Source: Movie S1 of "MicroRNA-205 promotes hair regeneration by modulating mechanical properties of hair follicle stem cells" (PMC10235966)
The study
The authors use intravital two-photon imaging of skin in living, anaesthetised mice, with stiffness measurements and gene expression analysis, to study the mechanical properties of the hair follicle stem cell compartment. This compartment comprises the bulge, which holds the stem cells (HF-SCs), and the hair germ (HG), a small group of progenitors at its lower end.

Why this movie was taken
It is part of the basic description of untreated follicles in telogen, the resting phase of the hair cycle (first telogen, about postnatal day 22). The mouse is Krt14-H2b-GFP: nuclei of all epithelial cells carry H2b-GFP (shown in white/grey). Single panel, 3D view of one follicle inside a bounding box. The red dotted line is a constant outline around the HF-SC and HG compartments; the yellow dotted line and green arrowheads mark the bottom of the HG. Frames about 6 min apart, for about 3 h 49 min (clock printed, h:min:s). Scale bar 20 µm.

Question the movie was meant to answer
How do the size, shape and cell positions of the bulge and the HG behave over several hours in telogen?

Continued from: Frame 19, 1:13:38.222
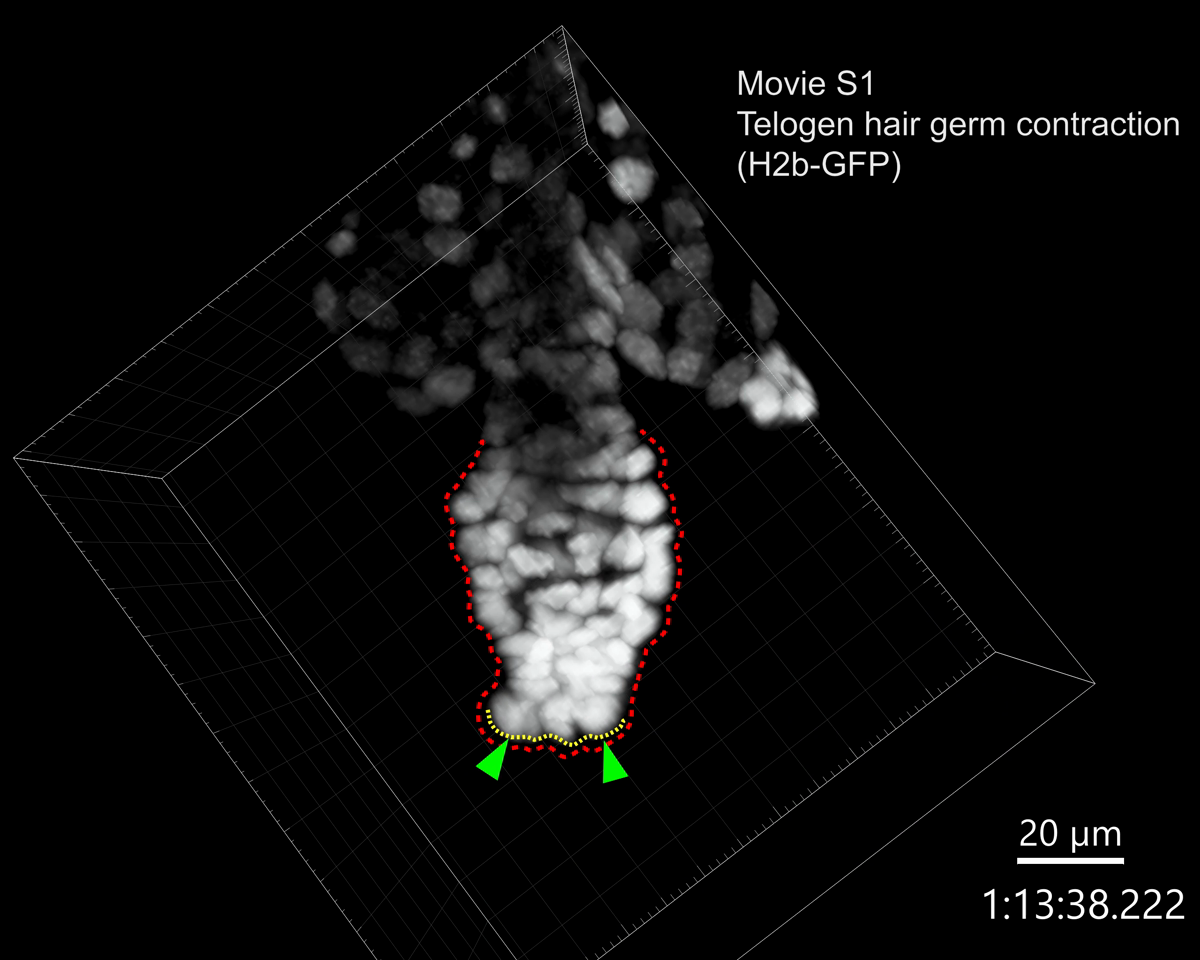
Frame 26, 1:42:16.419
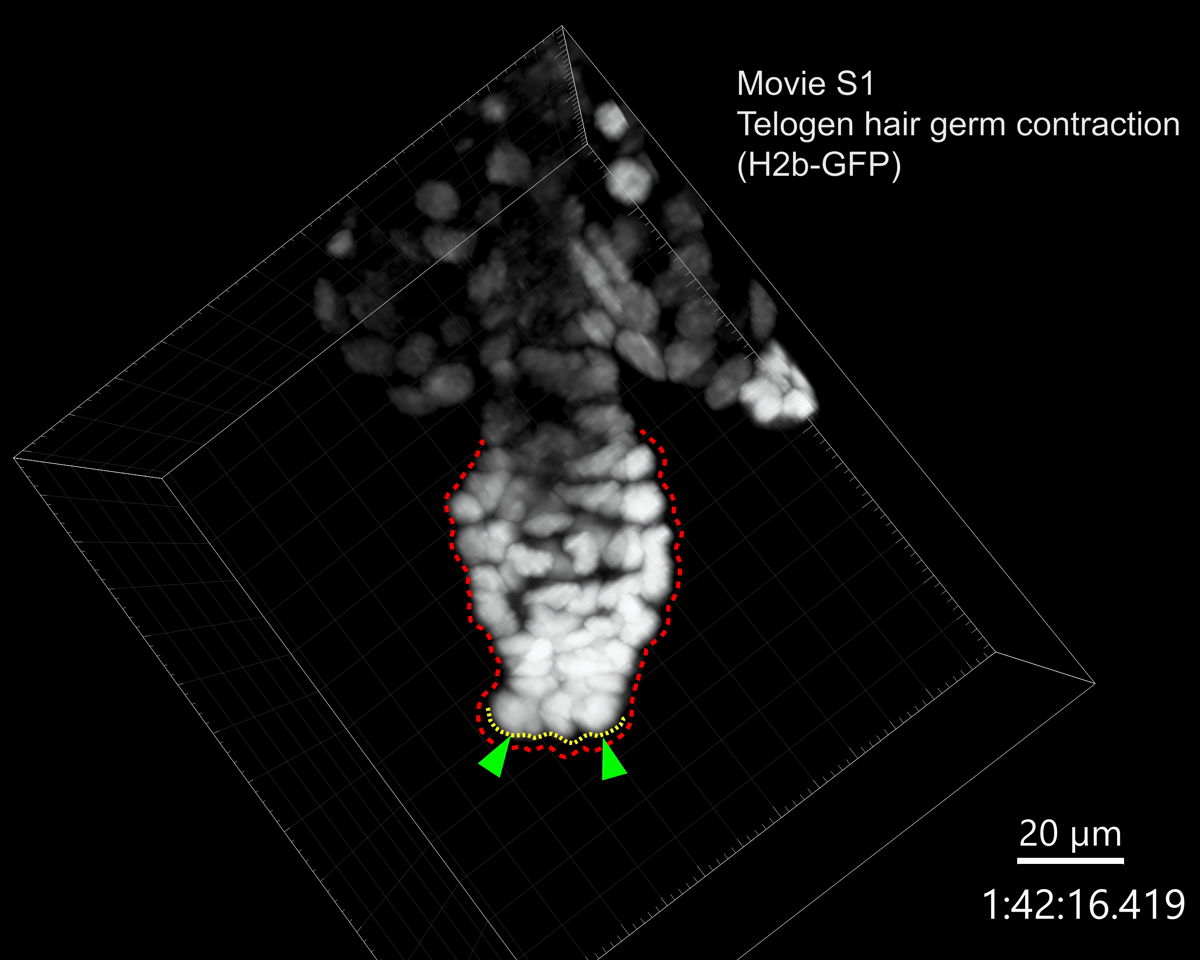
The HG goes on shortening, perhaps a little more slowly than before. Over these 29 minutes its lower nuclei rose by about another 0.3 µm and the marked base by about 0.4 µm, at the limit of what two time points can show but in the same direction as the earlier rise. Nothing drops back toward the starting level, and bulge nuclei stay at the same height to within 0.1 µm, so the movement belongs to the HG.

The basal HG nuclei look rounder and more separate, but nuclei elsewhere sharpened too, so I would not read this as a shape change. The HG flanks have not narrowed. If HG progenitors are contracting, slow actomyosin tension working against matrix and papilla would probably give this pace, although a push from the papilla would look the same.

Bulge HF-SCs keep their neighbours and I see no mitosis in either compartment. Faint nuclei at the top of the bulge changed visibility without moving, probably an optical effect.

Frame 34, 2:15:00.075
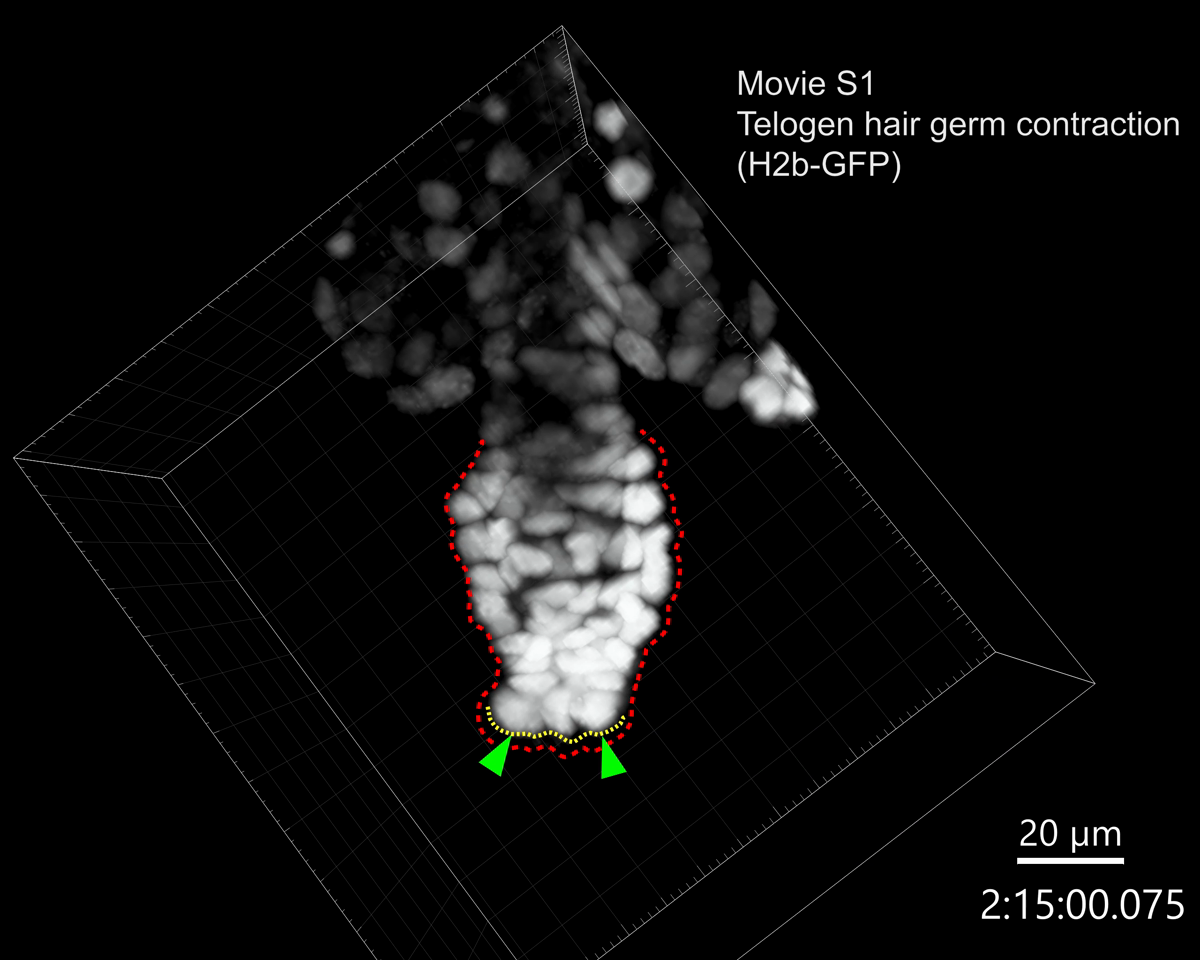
The HG continues to shorten slowly over these 33 minutes. Its lower nuclei rise by about 0.3–0.4 µm and the marked base by about a quarter of a micrometre, while bulge HF-SCs move by about a tenth, so HG progenitors have not settled into a fixed state. The base now lies nearly 2 µm closer to the bulge than at 0:12, and the flanks have not narrowed. Slow, one-directional movement fits sustained tension in HG cells, or pressure from the papilla, working against adhesion and matrix resistance; nuclei alone cannot show which forces are acting.

The basal HG nuclei look less separate again, so their rounder look earlier was probably optical. Bulge HF-SCs keep their neighbours and gaps, and I see no mitosis or cell loss in either compartment. Several probable sebaceous and neck nuclei look more speckled while staying in place, so sharper imaging probably contributes; in the large bright nucleus at the gland's lower edge the pattern is coarser and could be early chromatin condensation.

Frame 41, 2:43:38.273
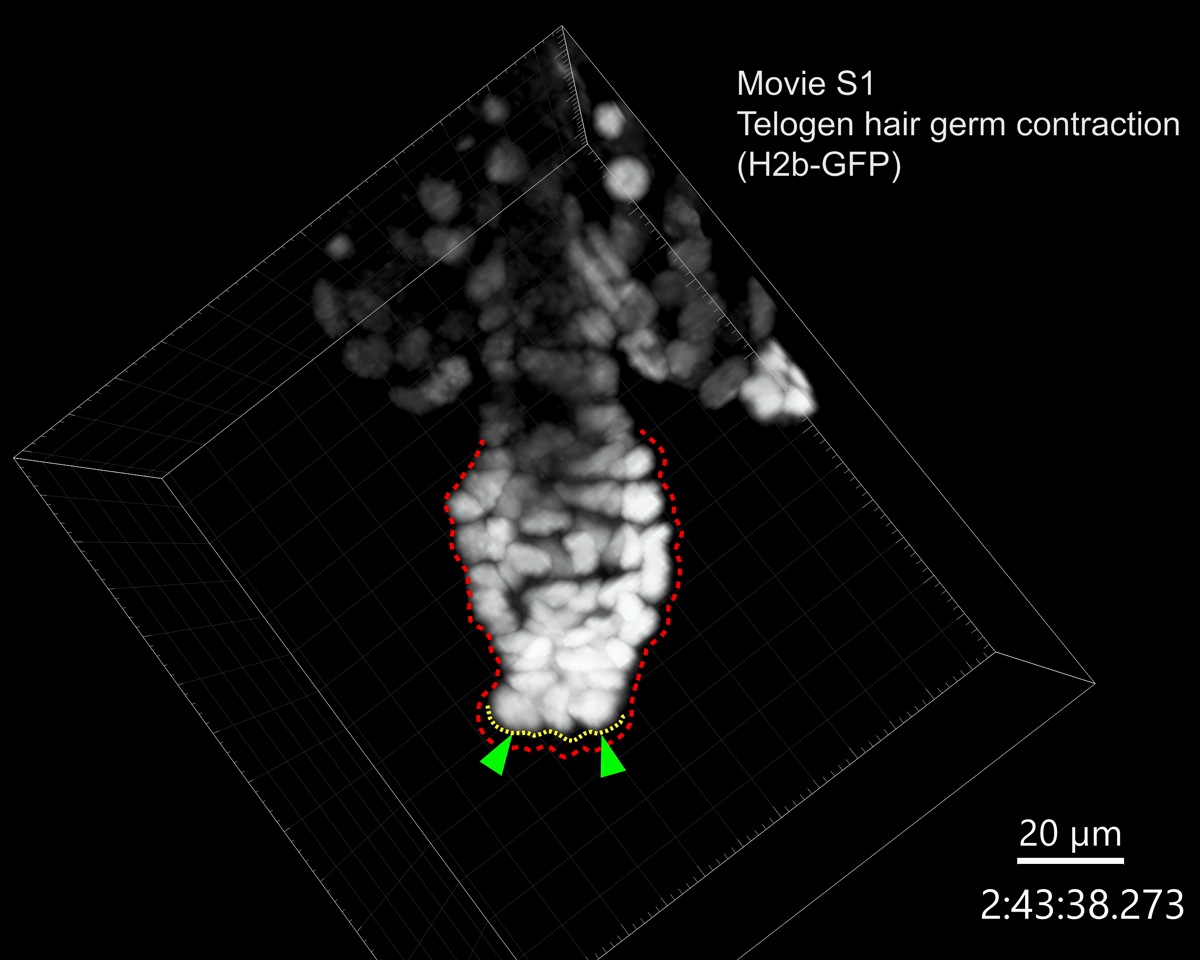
The HG shortens by roughly another 0.3–0.4 µm in these 28 minutes, while two gland-edge cells in the upper follicle appear to enter mitosis. Lower HG nuclei now lie about 2 µm closer to the bulge than at 0:12, with no springing back, which argues against a brief twitch but cannot distinguish sustained contractility from passive repacking. Bulge HF-SCs stay within about 0.1 µm and keep their neighbours, and I see no division in either compartment.

In the probable sebaceous region, the chromatin of the large nucleus at the gland's lower edge coarsens into strands and by 2:43 has drawn together into a bright, compact bar. On the other side of the neck, an oval nucleus develops thick bright strands by 2:39 and becomes lobed. Adjacent nuclei keep their smooth outlines, so a shift in imaging depth explains this poorly; condensing chromosomes are more likely. Nuclear breakdown in a maturing sebocyte remains possible.

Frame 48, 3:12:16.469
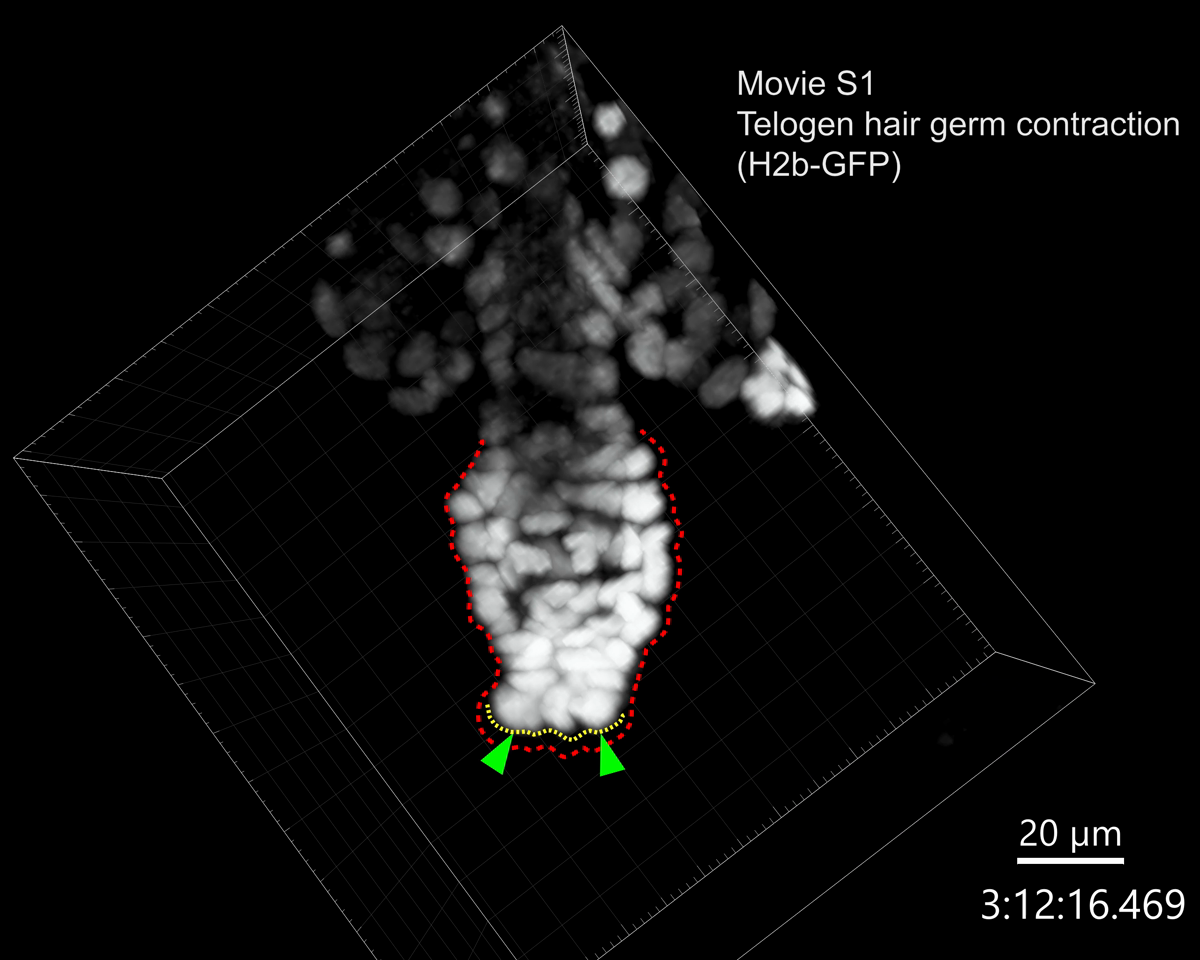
A cell at the gland's edge probably divides, while the HG stops shortening and holds. The bright, bar-like nucleus seen at 2:43 is replaced by 2:52 with two compact bright bodies about 6 µm apart, as separating chromosome sets would be; the pair stays at about that distance, then dims and loosens by 3:12, consistent with decondensing daughter nuclei. Fragmentation of a dying sebocyte nucleus is the main alternative, but the brief brightening and the similar size of the two bodies favour division.

On the other side, the lobed nucleus beside the neck broadens into a large, round, granular figure without yet splitting, and the oval nucleus above it becomes patchy and then angular. Both could be cells in early mitosis. Nearby neck nuclei barely change, so this is local rather than optical.

HG nuclei move by less than about 0.1 µm against the bulge, so HG progenitors now seem to be near force balance, held by tension or stable repacking. Bulge HF-SCs keep their neighbours and gaps, and I see no division there or in the HG.

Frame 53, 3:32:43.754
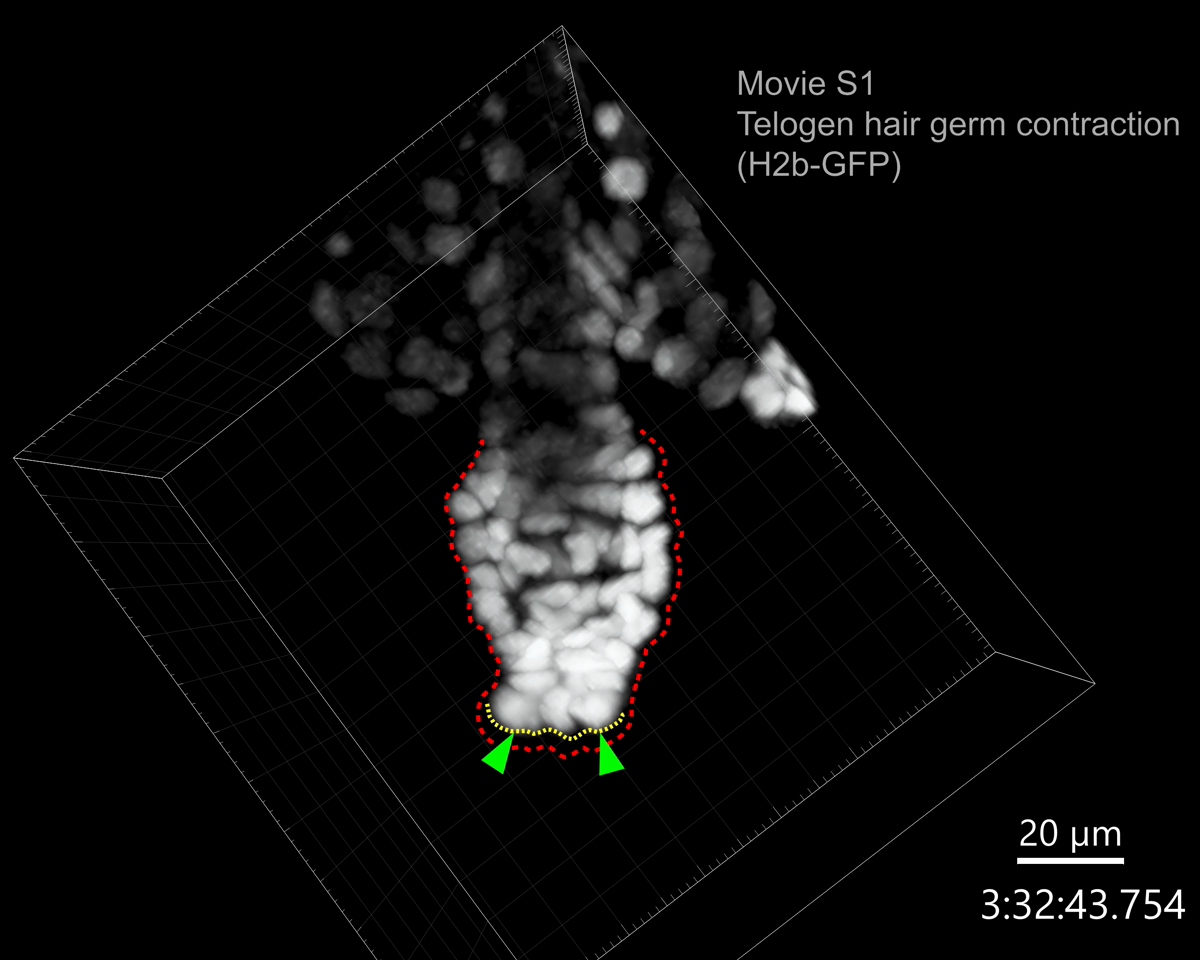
A second gland-edge cell divides on the other side of the neck, while the HG and bulge hold their form. The large, round, granular nucleus beside the neck broadens by 3:20, and by 3:24 two compact bright bodies lie about 6 µm apart along the lower edge of the gland; by 3:33 they are about 8 µm apart. Separation this rapid, followed by slower spreading, fits anaphase and telophase, so the earlier rounding was probably mitotic entry. Overlapping neighbours are possible but less likely. The cell just above it narrows to a bar by 3:24, which may be a metaphase plate seen edge-on. Across the neck, the daughters from the earlier probable division move apart, one coming to lie against the nucleus above and the other looking hollow. In telogen skin, gland proliferation is confined to the basal progenitors around the sebocytes (PMC11588336).

HG progenitors show no such splitting, and their base stays at the raised level within about a quarter of a micrometre. Bulge HF-SCs keep their neighbours and gaps. Division is confined to the upper follicle and cannot explain the HG's shortening.

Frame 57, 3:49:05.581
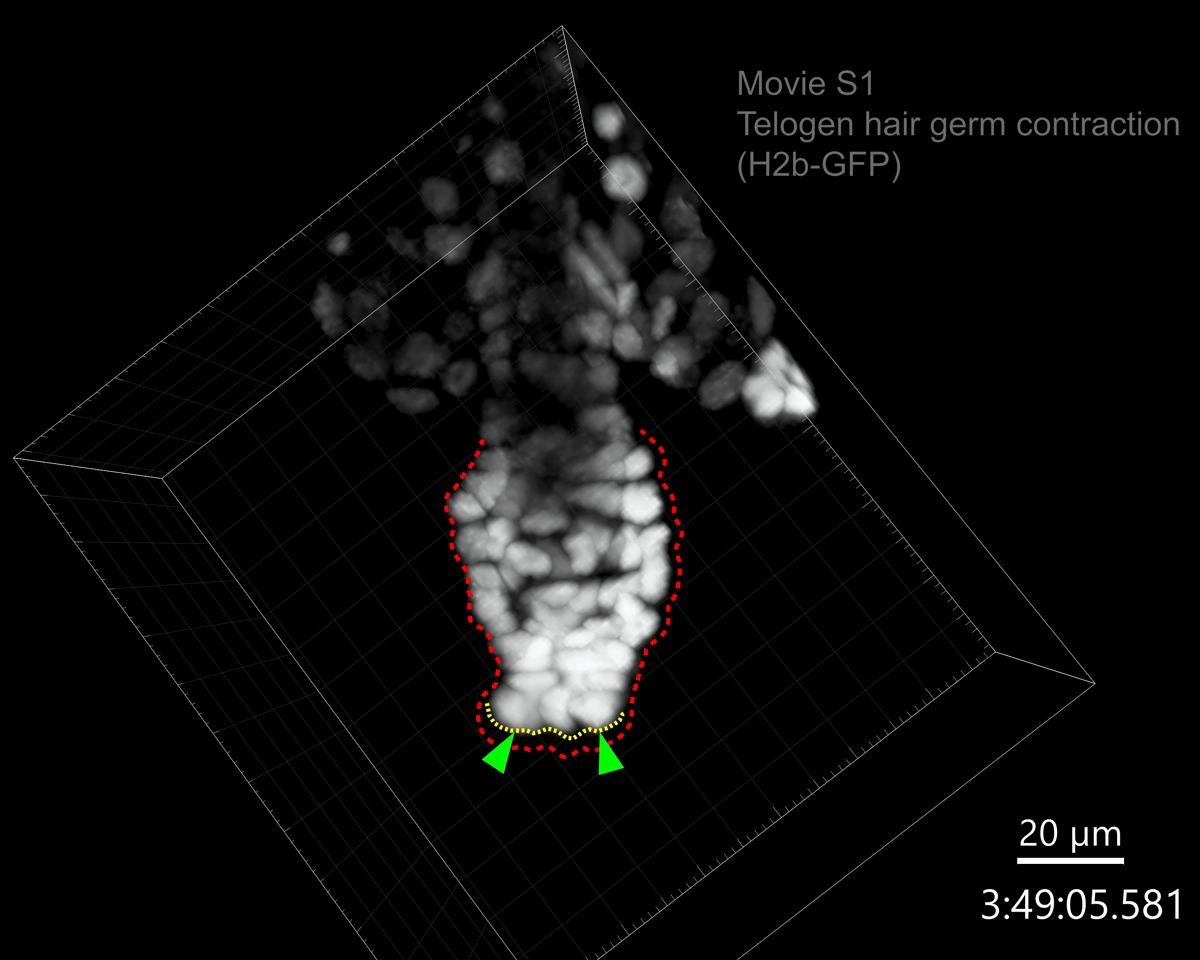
A third gland-edge cell divides here, while the HG and bulge hold their form. The nucleus above the earlier sister pair is a narrow bar at 3:41, probably a metaphase plate seen edge-on; by 3:45 it is two parallel bars about 5 µm apart, and by 3:49 they are about 8 µm apart. Parallel bars moving apart this fast are what anaphase looks like, so the nucleus's earlier patchy, angular look was probably mitotic condensation. The earlier pair spreads to about 9 µm, supporting a completed division, and the daughter that looked hollow on the other side of the neck is now a small, smooth-edged ring.

HG progenitors neither shorten further nor relax measurably. Their base ends about 3 µm inside the outline, against about 1 µm at the start, so the HG has shortened by about 2 µm relative to the bulge. The follicle as a whole has also shifted about 1 µm sideways, but neither the bulge nor the HG has narrowed. HF-SCs keep their neighbours and gaps. Over nearly four hours the HG is more deformable than the bulge, without visible division in either. Whether progenitor actomyosin or the papilla moved the base remains unresolved.

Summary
In the resting follicle, quiescent bulge HF-SCs are held by neighbours and basement membrane above the HG, a compact plug of progenitors probably seated on the unlabelled dermal papilla. After small drifts and a brief tilt of the lower follicle in the first 12 minutes, the HG shortens gradually from below: by about half a micrometre at 0:45, 1 µm at 1:13 and 2 µm at 2:43, roughly a tenth of its length. Each step is too small to judge between neighbouring time points. It then holds, with no clear relaxation, to 3:49. The HG does not narrow, and bulge HF-SCs keep their neighbours. I saw no division in either compartment, so closer packing or flattening of HG cells is the likeliest basis. Progenitor actomyosin or papilla pressure could drive it. Meanwhile, three probable sebaceous cells appear to divide, their chromatin separating at about 2:52, 3:24 and 3:45–3:49.

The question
The movie answers it for this follicle in outline. The bulge keeps its length, width and cell arrangement; its micrometre-scale inward shift at one margin is a sideways shift of the whole follicle, since both edges move together. The HG base moves about 2 µm toward the bulge, most of it before 2:43: compare the base with the constant outline at 0:00, 1:13, 2:43 and 3:49, while the large marginal bulge nucleus stays at nearly the same height. Cell positions in the HG change mainly along the follicle axis: the rounded basal nuclei rise, and the rows above them crowd together. The same surface nuclei can be recognised once the near-saturated first frames dim, but deeper ones cannot, so hidden rearrangement or cells slipping behind one another is unresolved. One follicle, nuclear signal only and a projected view cannot establish compartment volume, cause or generality.

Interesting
1. Gland-edge cells divide beside a non-dividing stem cell compartment. Nuclei on both sides of the neck condense and resolve into separated pairs, suggesting gland renewal proceeds during hair-cycle rest; in telogen skin, gland proliferation is confined to basal progenitors (PMC11588336). Fairly sure for the two late divisions, moderately sure for the first. Test with EdU or phospho-histone H3 plus a sebocyte marker, and single optical sections.

2. HG shortening is slow, decelerates and shows no visible recoil in this movie. It need not be permanent: in the study's 6-hour telogen movie (Movie S2), the HG base retreats slightly, advances by about 1.5–2 µm and partly retreats again while the bulge barely moves. This follicle may therefore show one phase of a slow cycle. Sure of direction, unsure of mechanism. Test with membrane and papilla reporters, laser ablation at the HG–papilla border, local myosin inhibition, and longer imaging.

3. The shortening seems to be taken up mostly in the upper HG next to the bulge. Nuclei there lie flattened across the follicle axis, as in the upper bulge, whereas basal HG nuclei stay round. The displacement changes sharply near the bulge–HG junction, so progenitors there may be squeezed between a stiff bulge and a rising base. Moderately sure of the pattern; the mechanical meaning is speculative. Test with 3D nuclear segmentation, actin and collagen imaging, and stiffness mapping along the follicle.

